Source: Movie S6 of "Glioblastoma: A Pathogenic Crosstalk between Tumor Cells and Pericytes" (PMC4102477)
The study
The authors put human glioblastoma cells together with mouse brain slices, living mouse brains or isolated mouse brain pericytes (contractile cells that surround small vessels), and use live imaging to examine how the two cell types interact.

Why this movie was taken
It is a magnified detail of a longer co-culture recording (Movie S4). Pericytes were plated for about two days on a soft silicone sheet coated with human laminin, then U87 glioblastoma cells, not treated with an inhibitor, were added. The grey image is transmitted light (DIC), showing all cells and the substrate; wrinkles in the silicone report pericyte contraction. Magenta is far-red fluorescent dextran loaded into the U87 cells beforehand; pericytes were not loaded with dye. Single panel, confocal, 8 frames 10 min apart, 1 h 10 min in total. No clock is visible in the frames seen and no scale is given. Arrows, arrowheads and asterisks were added by the authors.

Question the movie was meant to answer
How do the tumour cells behave among the pericytes, and what happens to their shape and to the magenta label over time?

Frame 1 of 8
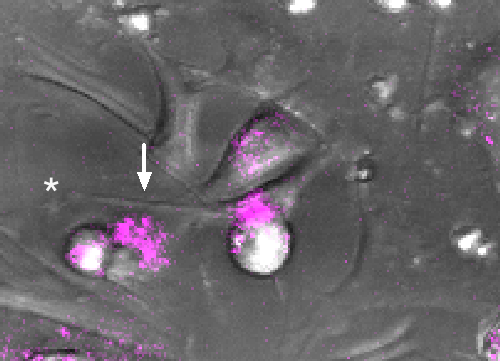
Two cell types share a deformable floor here. The pericytes, plated on laminin, grip it through integrins, and their actomyosin pulls on it. The silicone buckles where traction is high, so the long folds report contractile force, as pericytes use in the brain to narrow small vessels. Here the folds converge on an unlabelled, angular structure, probably a pericyte at a traction node. The U87 glioblastoma cells were added later, carrying dextran. Dextran cannot cross membranes freely and, if taken up by endocytosis, sits in endosomes and lysosomes, so it should stay with its cell unless that cell divides, sheds material, breaks or joins another. The experiment asks whether tumour cells reach out to pericytes, and whether shape and label stay theirs.

At the start, contacts already seem established. A dense dextran patch lies between a large, rounded, refractile cell and a spread, angular cell with sparser, granular dextran. A small wedge-shaped body with a short arm sits in the same gap, so the patch may belong to it rather than to the sphere, which is probably a weakly attached tumour cell. The angular cell could be a spreading U87 cell or a pericyte that has already acquired label; one frame cannot decide. From near their junction, a thin process runs past the arrow toward the asterisk, probably a tumour-cell extension, although a substrate fold could look similar. Beside it, another rounded, labelled cell adjoins a granular dextran patch, whose owner is unclear.

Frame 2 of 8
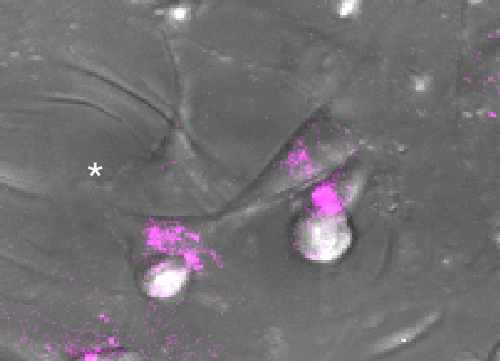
The spread cell is remodelling from a broad, angular shape into a spindle, with one end drawn out toward the smaller labelled cell. Its granular dextran stays near the cell body and looks more compact, as expected if labelled vesicles gather there while the tapered end stays nearly vesicle-free. Elongation within ten minutes fits actin-driven extension combined with actomyosin narrowing, though tension from attached neighbours could also stretch it.

The thin line past the former arrow now borders the smaller cell's dextran patch, so it may be a stretched cell edge or fold rather than a free tumour-cell process. That rounded cell has moved from beside the patch to beneath it, suggesting a mobile, loosely held body. The dense dextran between the large round cell and the wedge-shaped body has kept its place between them, with no clear transfer to the spindle cell.

Much of the apparent movement is whole-field drift, but the folds around the asterisk have also rearranged, so traction on the silicone is still shifting. They still converge on the unlabelled angular structure, a likely pericyte, although which cell pulls is unresolved.

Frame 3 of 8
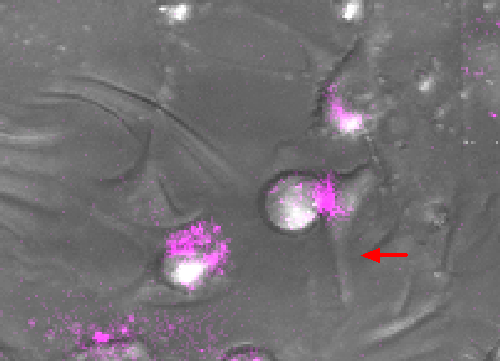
The spindle cell has let go of its long tail and pulled back into a compact body, away from both rounded cells. Its dextran is gathered into one brighter clump with little change in total signal, as a thicker, retracted cell would give without any new label. Loss of adhesion at the tail followed by actomyosin recoil is the likely mechanism. The folds that converged beside the tail have opened into a longer, straighter one, so the pattern of traction on the silicone changed as the tail was lost.

The large round cell has rolled roughly a quarter turn around the dextran patch, which stayed almost in place. Its dark rim now closes all the way round, even on the side facing the patch, and a smaller, flatter body with a broad side arm lies beyond it. The sphere is therefore probably a separate, loosely attached cell, with the dextran held in the anchored, arm-bearing one, although a thin link below the image plane cannot be excluded. Since the patch remained when the spindle cell withdrew, its dextran was probably not polarised toward that contact.

From the anchored cell, which behaves like a probing U87 cell, a thin process largely free of dextran now extends past the arrow. In the smaller cell, the label curves around its sphere.

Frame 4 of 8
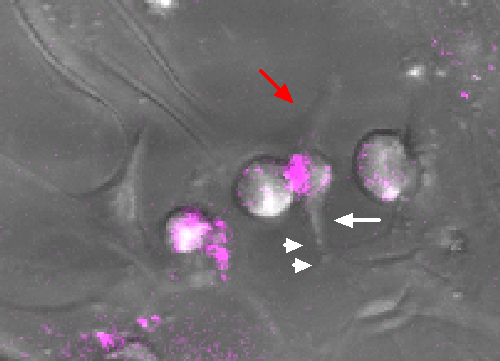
The arm-bearing U87 cell is becoming more polarised. Its broad side arm has been lost, leaving a small rounded body beside the sphere, with a faint new process on one side (red arrow) and the existing one on the other (white arrow). That older process is thicker at its base but appears shorter, and a faint bead near the arrowheads could be its tip or residue from retraction. Protrusion and withdrawal within ten minutes suggest actin-driven probing, although recoil under tension could also thin these arms. Dextran stays concentrated at the side of the body facing the sphere, with some on the far side of the same small body. The sphere itself has only sparse label and keeps its own rim.

The compact former spindle cell is gone from its place, and a sphere with sparse label now stands about one cell diameter away. It is most likely that cell, rounded up after losing its grip; its label would look fainter once its contents lifted out of the confocal plane, but the gap between frames leaves some doubt. It is about as large as the sphere beside the U87 cell, which fits that sphere also being a whole rounded cell.

In the smaller cell, the sphere has moved around its shrunken patch and shows strong label, although its brightness may have masked some label before. The unlabelled cell at the folds has narrowed, and the folds have shifted into a steeper set and weakened somewhat.

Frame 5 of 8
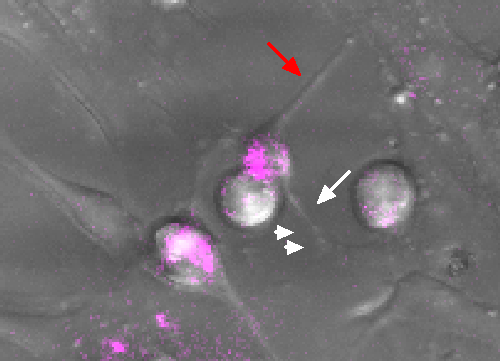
The U87 cell beside the large sphere is committing to one of its two protrusions. The faint process at the red arrow has become a long, straight arm with a small bead at its tip, while the older arm at the white arrow has thinned to a beaded thread. Actin-driven growth probably builds the new arm; the old one may be losing cytoplasm as it retracts or is stretched by the moving cell. The dextran-rich body has swung around the sphere, perhaps pulled by tension in the new arm. Its label stays at the body and both arms remain largely dextran-free, so no transfer is evident.

The smaller labelled cell's patch and sphere now form one continuous body that tapers into a long process, strengthening the view that they are one cell. Beside it, the unlabelled cell, probably a pericyte, has become a spindle pointing toward it without visible dextran. Folds once converged on this cell; the nearby ones have now largely faded, while folds farther from the tumour cells in the same culture stay strong. A focus change is therefore an unlikely cause, and local traction has probably eased as the cell changed shape.

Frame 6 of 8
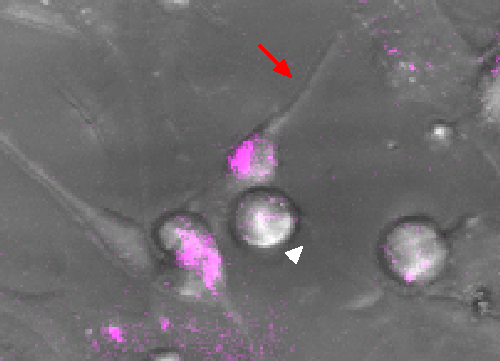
The U87 cell has become a simple one-armed cell, and its dextran-rich body has pulled away from the refractile sphere. The gap opens without drawing out any visible neck, and the dense dextran goes with the body while the sphere carries only sparse label. This strengthens the view that the sphere is a separate, loosely attached cell, although a thin link out of focus could still join them.

The older process has disappeared from beside the sphere, probably withdrawn or broken, whereas the arm at the red arrow persists and is thicker at its base. An anchored arm under actomyosin tension could have drawn the body away. Dextran gathers on one side of the body, leaving the arm clear, as expected if vesicles cluster beside the nucleus.

The neighbouring labelled cell's dextran has stretched toward its tapered process. The unlabelled spindle now appears to abut that cell but shows no dextran, so contact has not produced detectable transfer. The fold on the far side of the sphere is also fading, so the loss of buckling is spreading to both sides of this group of cells.

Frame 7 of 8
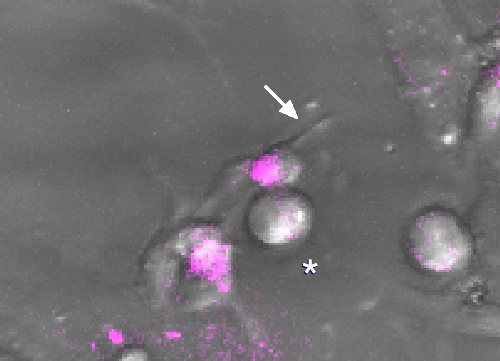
The U87 cell is shortening its leading arm and linking up at its other end, so "one-armed" no longer describes it. The long arm has lost roughly half its visible length, leaving a short, straight stub beside the white arrow, and the body has flattened along the same axis. Loss of adhesion at the tip followed by actomyosin retraction is the likely cause. On the opposite side, a faint strand seen earlier is now a broad band reaching the neighbouring cells. It could be the tumour cell's own second process or an extension of the unlabelled cell.

That unlabelled cell, probably a pericyte, has lost its long tail and curved closely around the labelled neighbour. The few dextran specks over it are too close to background to show transfer. As its tail went, the silicone beside it became almost smooth, so little local traction remains there; which cell let go is not shown.

Dextran remains dense in the U87 body and largely absent from its arm and the band. The refractile sphere still touches the body with only sparse label and a complete rim, as a separate rounded cell would.

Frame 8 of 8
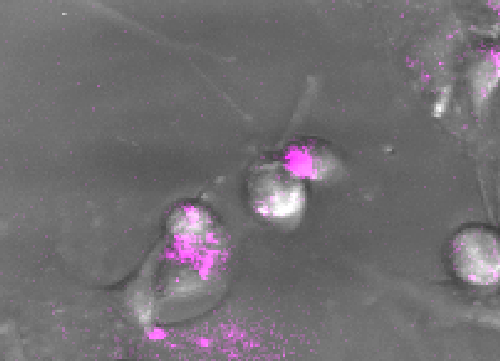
The U87 cell has lost its broad connection to the neighbouring cells and moved away from them, leaving only a faint trail with two small beads. Adhesion probably failed at one end and the band recoiled, perhaps leaving membrane fragments. Its short arm is now somewhat longer and points in a new direction, either because it swung and extended or because a new arm replaced it, so probing continues. The refractile sphere overlaps the body again and bulges along one edge, so the two repeatedly touch and part, as a loosely held rounded cell beside an anchored one would; continuity is still not excluded.

In the neighbouring pair, the dextran now lies as clumps below the small sphere, beside a broad, smooth-edged, mostly unlabelled sheet. The label has moved within the pair but occupies about the same area as ten minutes before, so it has not dispersed. The sheet may be the labelled cell's own vesicle-poor edge or the adjoining, probable pericyte, drawn out along the pair's side. Membranes cannot be resolved here, so transfer or fusion remains possible but unshown.

The silicone around the group stays nearly free of folds, so the local loss of traction has lasted. Across the movie, tumour-cell shape changed within each ten-minute interval, while the U87 cell's dextran stayed in its body.

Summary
The pericytes grip laminin and pull on the soft silicone, which buckles into folds. U87 cells, carrying preloaded dextran probably held in vesicles, attach among them and probe with short-lived processes, presumably built by actin and withdrawn by actomyosin.

From 0 to 20 min, a dextran-bearing angular cell of uncertain identity narrowed, lost its tail and compacted; it is most likely the sphere that stands nearby from 30 min. By 20 min, a small U87 cell wedged beside a large refractile sphere had extended a thin process. A second process appeared at 30 min and was a long arm by 40 min, while the first thinned into a beaded thread and was gone by 50 min. The arm shortened at 60 min, when a broad band reached the neighbours. At 70 min only a beaded trail remained, and an arm pointed in a new direction.

Nearby, an unlabelled, probable pericyte, on which folds first converged, became a spindle by 40 min and was closely apposed to a labelled cell by 60 min. The folds around these cells weakened from 30 min and were nearly gone by 60 to 70 min. Folds farther from the tumour cells in the same culture stayed strong, so neither drift nor focus explains the loss. It suggests that local traction eased, as reported for such co-cultures, where tumour cells destabilise existing wrinkles and new ones form (PMC10177553).

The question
The movie answers this partly. It shows clearly that U87 shape is unstable: the cell extends, withdraws and replaces slender processes within 10 to 20 minutes (frames 3 to 8), while its body shifts around the sphere. Its dextran stays in the body, leaving the arms nearly clear.

The neighbouring labelled cell's dextran moves around its small sphere and changes outline, but covers a similar area throughout. In another recording from this culture, label left a rounded cell for an adjacent unlabelled one within about 30 minutes; no such emptying is seen here, although transfer before the movie began cannot be excluded. Without a pericyte or membrane marker, the movie cannot show which contacts involve pericytes. It also cannot show that tumour-cell contact caused the folds to fade, only that both happened in the same place and time.

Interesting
1. The sparsely labelled sphere keeps a closed rim, matches the size of another rounded cell, and parted from the U87 body in frame 6 before overlapping it again in frame 8. I think it is a second, poorly attached cell, with moderate confidence; a tethered giant bleb is less likely. Membrane and nuclear dyes with z-stacks would show continuity and whether each part has a nucleus.

2. The new arm became prominent as the older one thinned. In neutrophils, protrusion raises membrane tension, which suppresses secondary fronts (PMC4900667); arms here might compete in a similar way. My confidence is low, from one cell. Faster imaging with an actin reporter, plus laser cutting of one arm, would show whether the other then grows.

3. Two beads remained on the trail after the broad band was lost (frame 8). They could be retraction-fibre swellings or shed membrane; in other migrating cells, vesicles form on such fibres and can pass material to neighbours (PMC9786993). I am moderately confident that they are residue, but not that they carry cargo. Labelled U87 membrane and marked pericytes would show whether they detach and are taken up.

